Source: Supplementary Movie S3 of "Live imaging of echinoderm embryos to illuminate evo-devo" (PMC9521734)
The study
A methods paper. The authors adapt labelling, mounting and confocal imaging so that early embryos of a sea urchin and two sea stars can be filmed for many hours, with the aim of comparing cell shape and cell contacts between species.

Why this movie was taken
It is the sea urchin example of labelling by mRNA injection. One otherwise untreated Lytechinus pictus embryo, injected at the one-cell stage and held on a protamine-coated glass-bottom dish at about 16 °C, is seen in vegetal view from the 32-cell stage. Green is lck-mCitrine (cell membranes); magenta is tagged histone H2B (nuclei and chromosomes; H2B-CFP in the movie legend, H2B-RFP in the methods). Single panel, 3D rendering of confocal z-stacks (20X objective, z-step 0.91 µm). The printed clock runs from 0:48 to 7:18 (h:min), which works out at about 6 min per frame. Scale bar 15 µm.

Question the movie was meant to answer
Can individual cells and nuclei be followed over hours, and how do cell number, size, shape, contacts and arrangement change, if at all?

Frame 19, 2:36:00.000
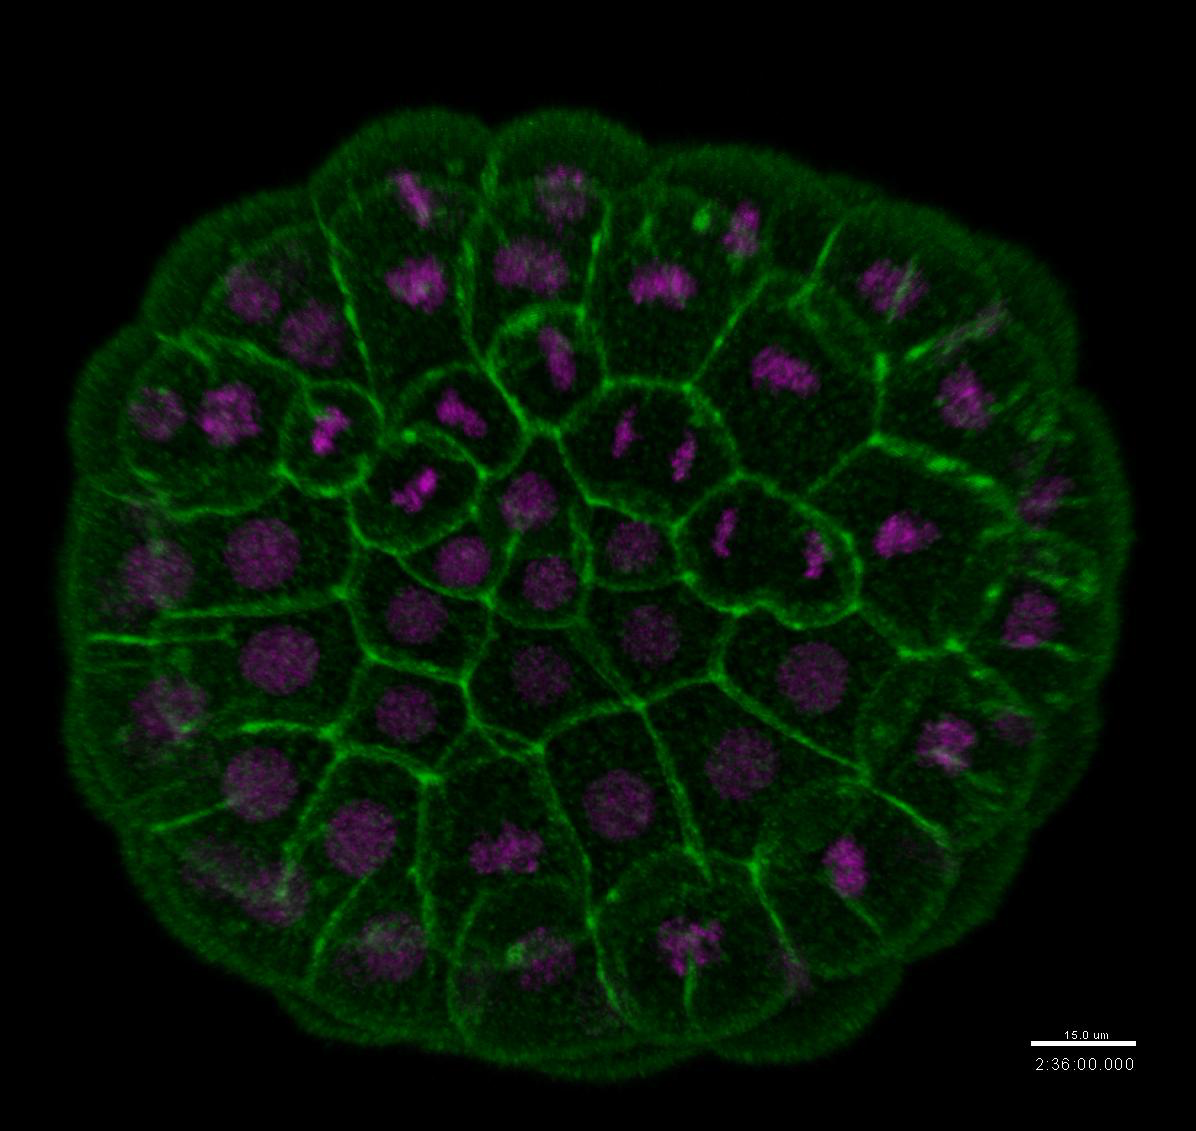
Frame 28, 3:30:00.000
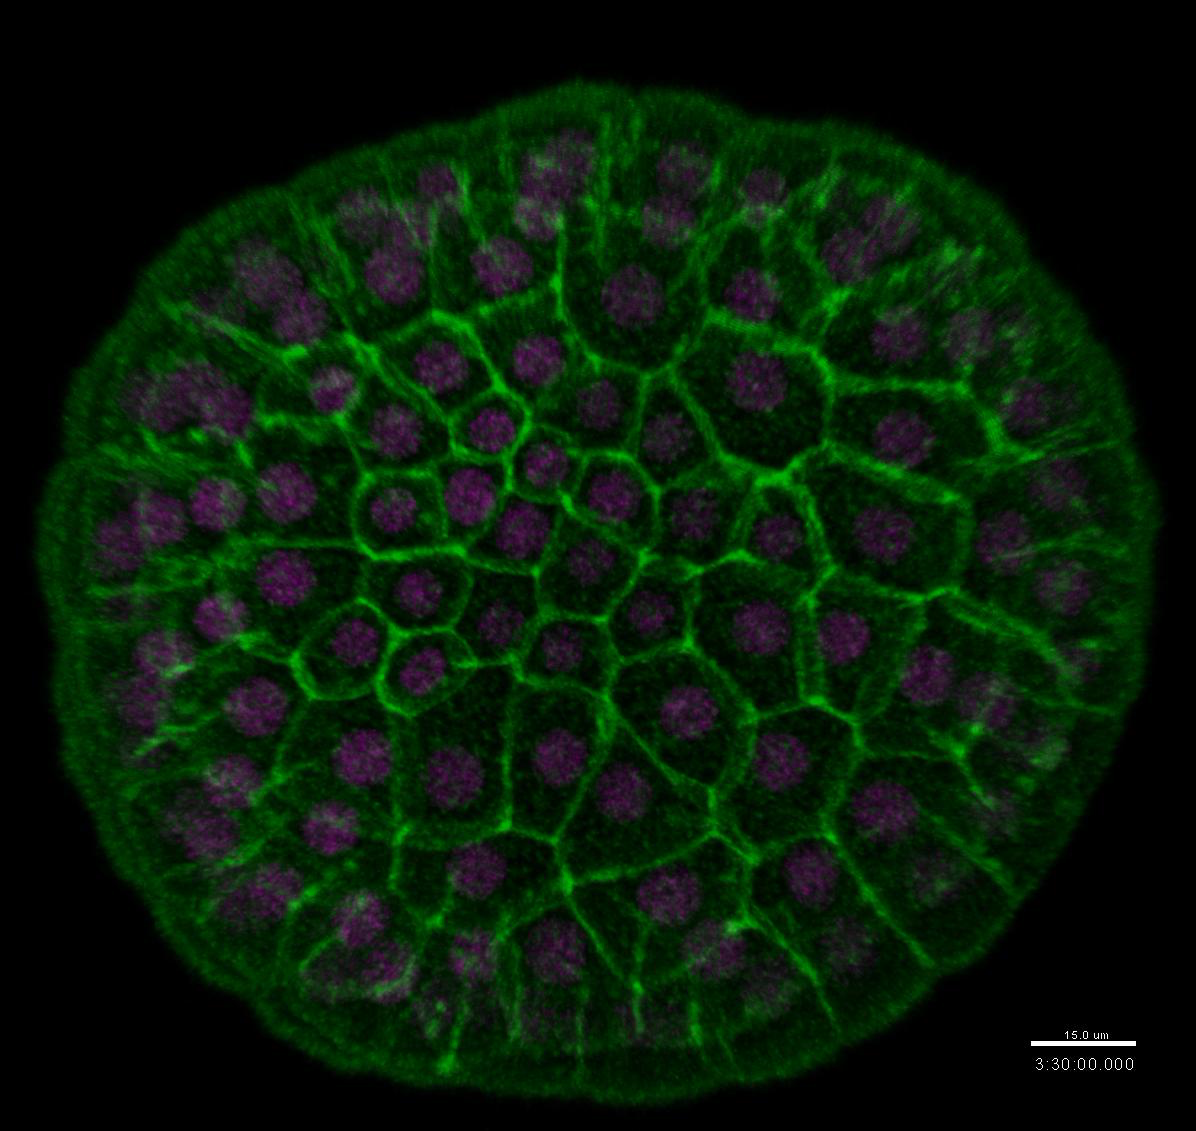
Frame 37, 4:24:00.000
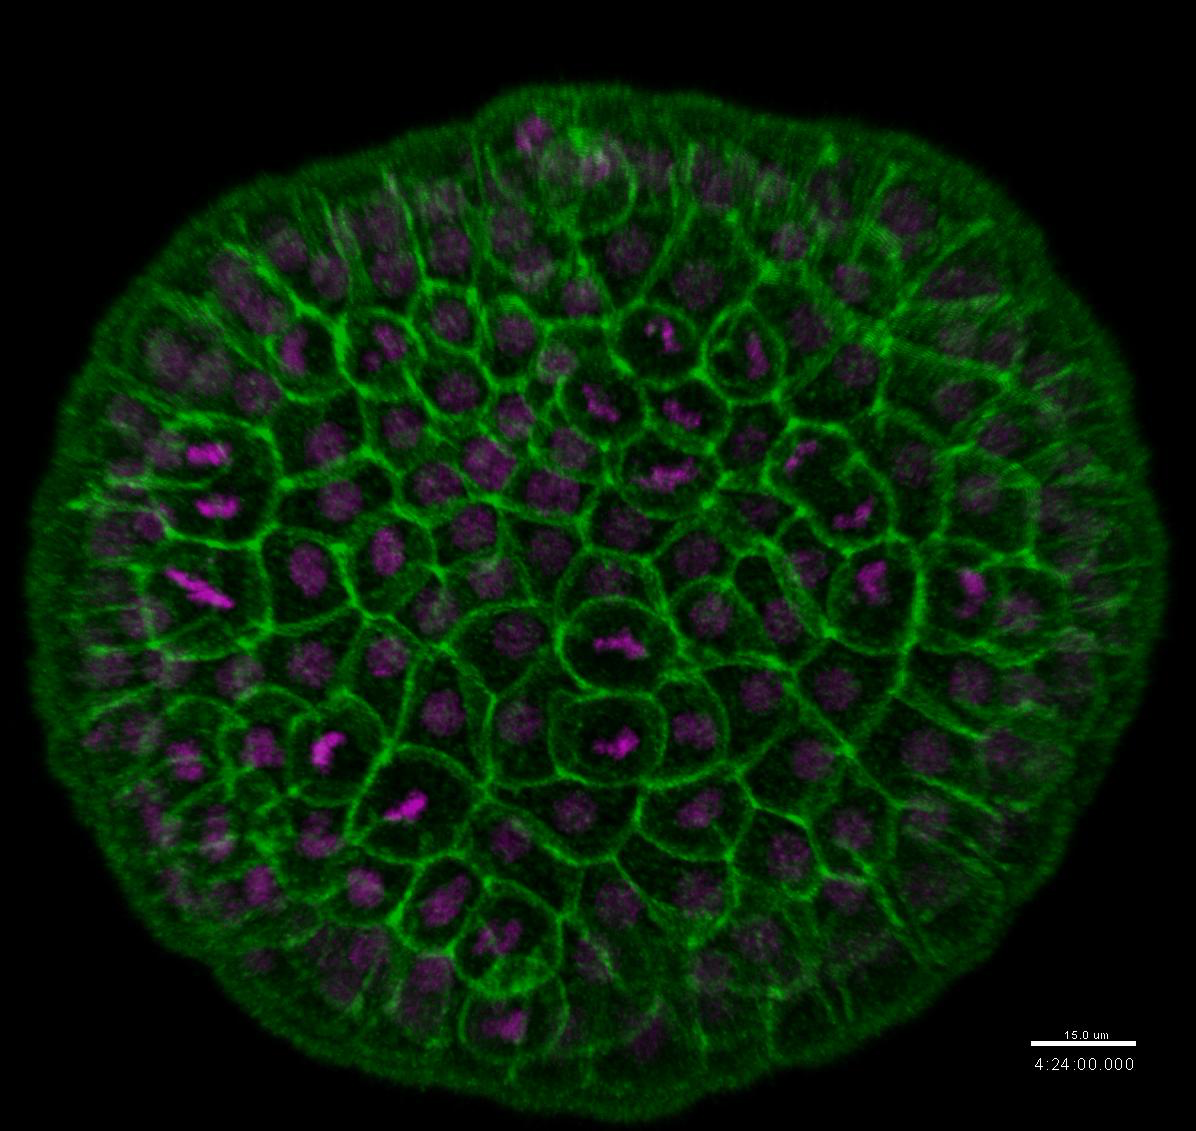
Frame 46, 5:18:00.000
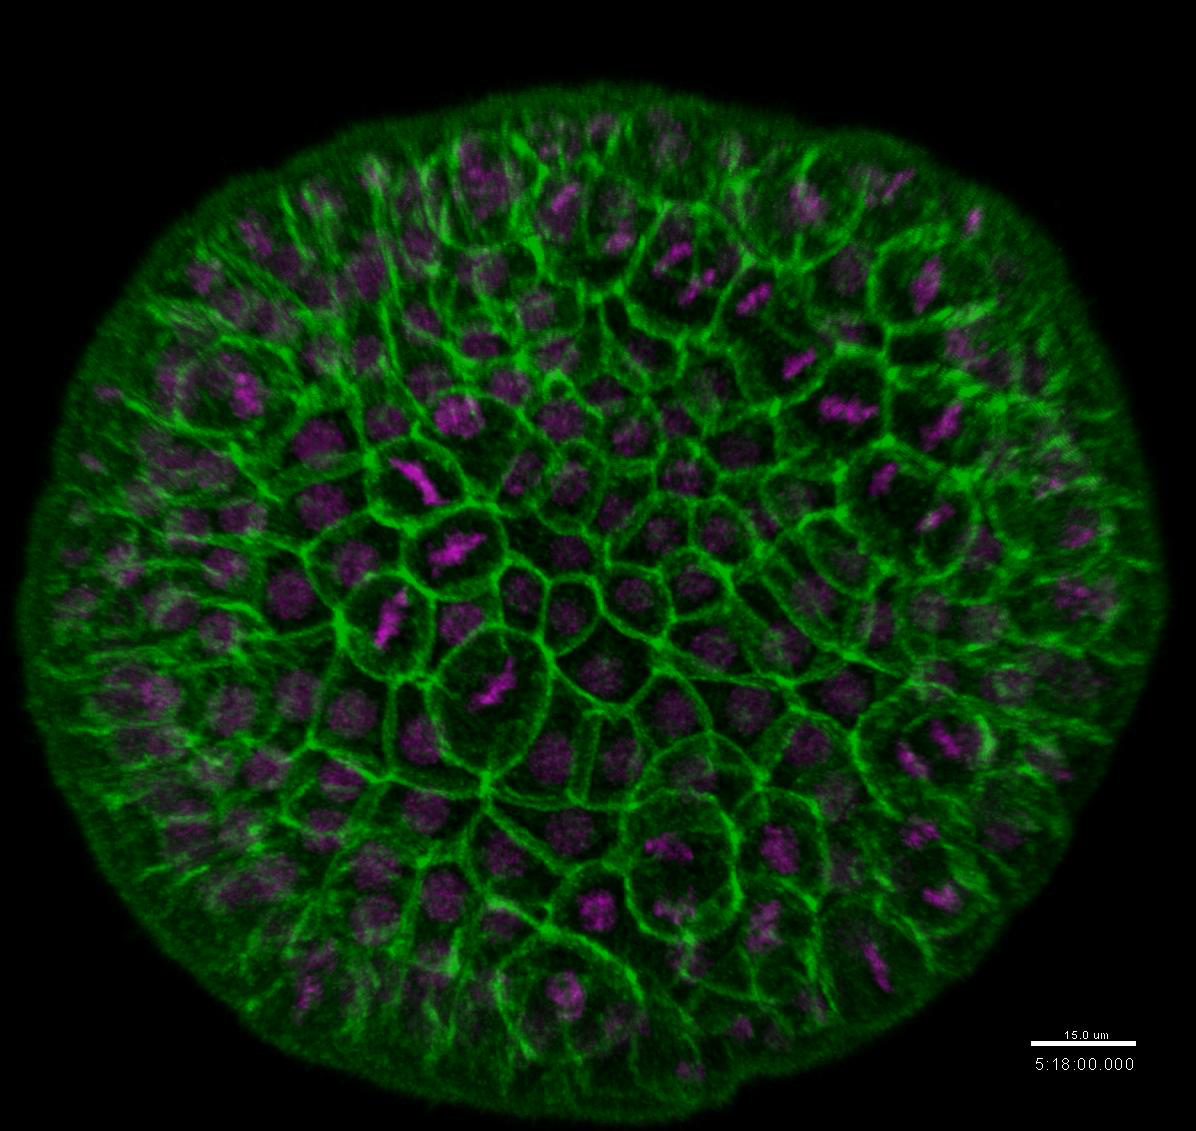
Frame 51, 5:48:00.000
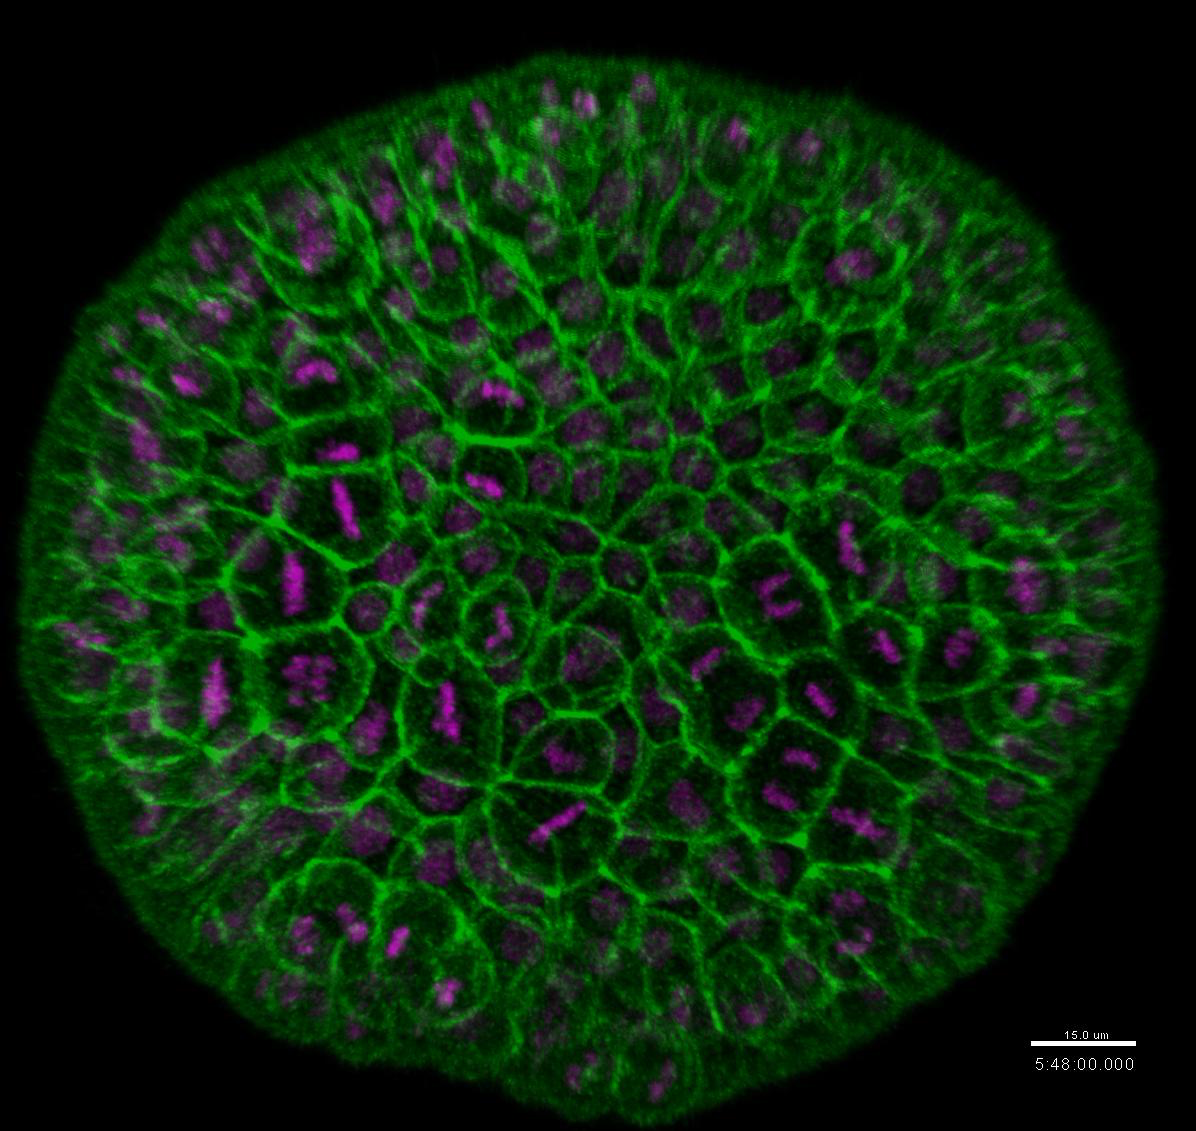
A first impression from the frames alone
Four sibling small micromeres spread one division over about 160 minutes, and some divide alongside neighbouring large-micromere clones. Seen, from frame-by-frame notes: the small micromeres reach anaphase at about 3:00, 4:36, 5:00 and 5:42. The slow cycle and final count of eight are established for this lineage; the background explains no such spread. The first division coincides with the late large micromeres dividing at 3:00-3:12. The third falls within the 4:48-5:06 burst of one late large-micromere clone, and the fourth within the 5:24-5:48 burst of the last one. The second, at 4:36, follows the early-group divisions by at least about 12 minutes, so the match is partial. Inference: each small micromere could keep the phase of the micromere it shares with a large micromere, or neighbours could entrain one another. With only four events, coincidence remains possible.

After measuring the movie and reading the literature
Four germline founder cells divide hours apart
In one filmed sea urchin embryo, the four tiny cells that found the germ line each divided once, but up to 2 h 42 min apart, and, if the sister cells are paired correctly, in the same order as their sisters' families.

Sea urchin embryos set aside four small micromeres at the vegetal pole. They found the germ line, and it is established that they divide slowly and reach eight. In this film their single division is strikingly uneven. The four cells form almost together, with nuclei still reforming in the first two frames. Yet all four reach anaphase far apart, at 3:00, 4:36, 5:00 and 5:42. The first reader's times are right, and no repeated frame or fading explains them.

Why is less certain. The tests that would settle it cannot be run here: the film starts after the sister pairs have formed, it shows one embryo, and the other sea urchin movies end too early. A fixed phase shared by each small micromere and its sister fails, because one of four divides about an hour before its clone's third round.

A weaker link remains. The four large-micromere clones keep one average order, upper-left, upper-right, lower-right, lower-left, over three rounds. Pairing each small micromere with a large one by nuclear distance gives the same pairing in four of four frames. With it, all four small micromeres divide in sister-clone order, and three of four lie inside or soon after their clone's third round. Among 24 pairings it fits best.

Several measurements speak against making much of this. The left small micromere lies almost equally near two large ones, and exchanging that pair reverses the result. Once the last two cells were found, the two early clones overlapped in round three. Exact order arises by chance once in 24 tries, or twice if those two clones are tied, and I chose the test after looking. For two of the four cells the sister clone is also a dividing neighbour, so neighbour effects are not excluded. The first divider has the largest nucleus, so size may contribute, though size does not order the rest. An embryo-wide gradient exists in two of three cycles, but it is too small and runs differently.

The source paper does not discuss the timing. Its Figure 5 shows one small micromere apparently still single at 4.25 h while others look doubled; Figure S1 shows mounting only. The nearest study I opened, of five reconstructed embryos, pools small micromeres and reports no sister or mother-daughter correlation. What is left as new is the four individual times and a possible, not demonstrated, clone order. Tracking these pairs from the 16-cell stage in about ten embryos would test it.

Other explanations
1. Coincidence of independent, variable long cycles. For: n = 4; published model in which asynchrony accumulates without lineage correlation (PMC5133568); the top SM fits no sister round. Against: 2 of 4 SMs fall inside the 12-24 min range of their probable clones. About 0.35.
2. Neighbour entrainment (first reader). For: the top SM divides between the second rounds of adjoining LR and LL; centre and left SMs divide next to bursting clones that they touch, so sister and neighbour effects are not separable for these two. Against: undivided SMs sit near several earlier bursts without entering mitosis. Contacts were not measured. About 0.12.
3. Cell size. For: the first divider has the largest mean nuclear area (1984 px; others 1676-1809; SD 88-158). Against: left is second largest but last. Cell volume was not measured. About 0.08.
4. Embryo-wide gradient of temperature, light or view. For: outer sectors differ by 2-3 frames in the last two cycles measured. Against: the sector beside the earliest clone UL (135 degrees) is late then; too small for 162 min. In the first cycle measured that sector does not differ from the one by LR, so that cycle does not help. About 0.05.
Tracking error is unlikely, since each SM stays interphase in view until its own plate.

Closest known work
Nearest opened: PMC5133568 (passages), five reconstructed sea urchin embryos (Paracentrotus lividus) from the 32-cell stage, with small micromeres as a class. Same: asynchrony grows through the rounds. Differs: cells are pooled by type, quadrants are not kept, and it reports no significant sister or mother-daughter correlation. I did not see its small-micromere spread, which is in figures and supplement. Left as new: the four individual times in one L. pictus embryo, and their possible match with sister-clone order.
PMC9521734 (source, opened): clone map only.
PMC4501849 (worm sister-division asynchrony) and PMC5764573 (annelid micromere 4d cycles): search listings only, not opened; other animals.
The slow cycle and final eight cells are established knowledge. Pehrson and Cohen 1986 and Tanaka and Dan 1990, recalled from memory and not reachable, may already report such asynchrony.

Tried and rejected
- Automatic lineage linking gave no output; blob detection over-split nuclei. Manual tracking used instead.
- Membrane watershed for SM cell area was erratic, dropped.
- Sharing of a fixed phase by all four pairs: rejected (top SM, about -60 min).
- The first reader's match of the first SM with late large micromeres: true in time (LR 2:54-3:00, LL 3:12), but not its probable sister clone.
- Sister check by distance: supports the pairing overall, but shows the left SM as ambiguous.
- The two missing third-round cells were found: UL's last cell at 4:18 makes UL and UR overlap, which weakens the order.
- Embryo-wide gradient: different direction and too small, in two of three cycles.

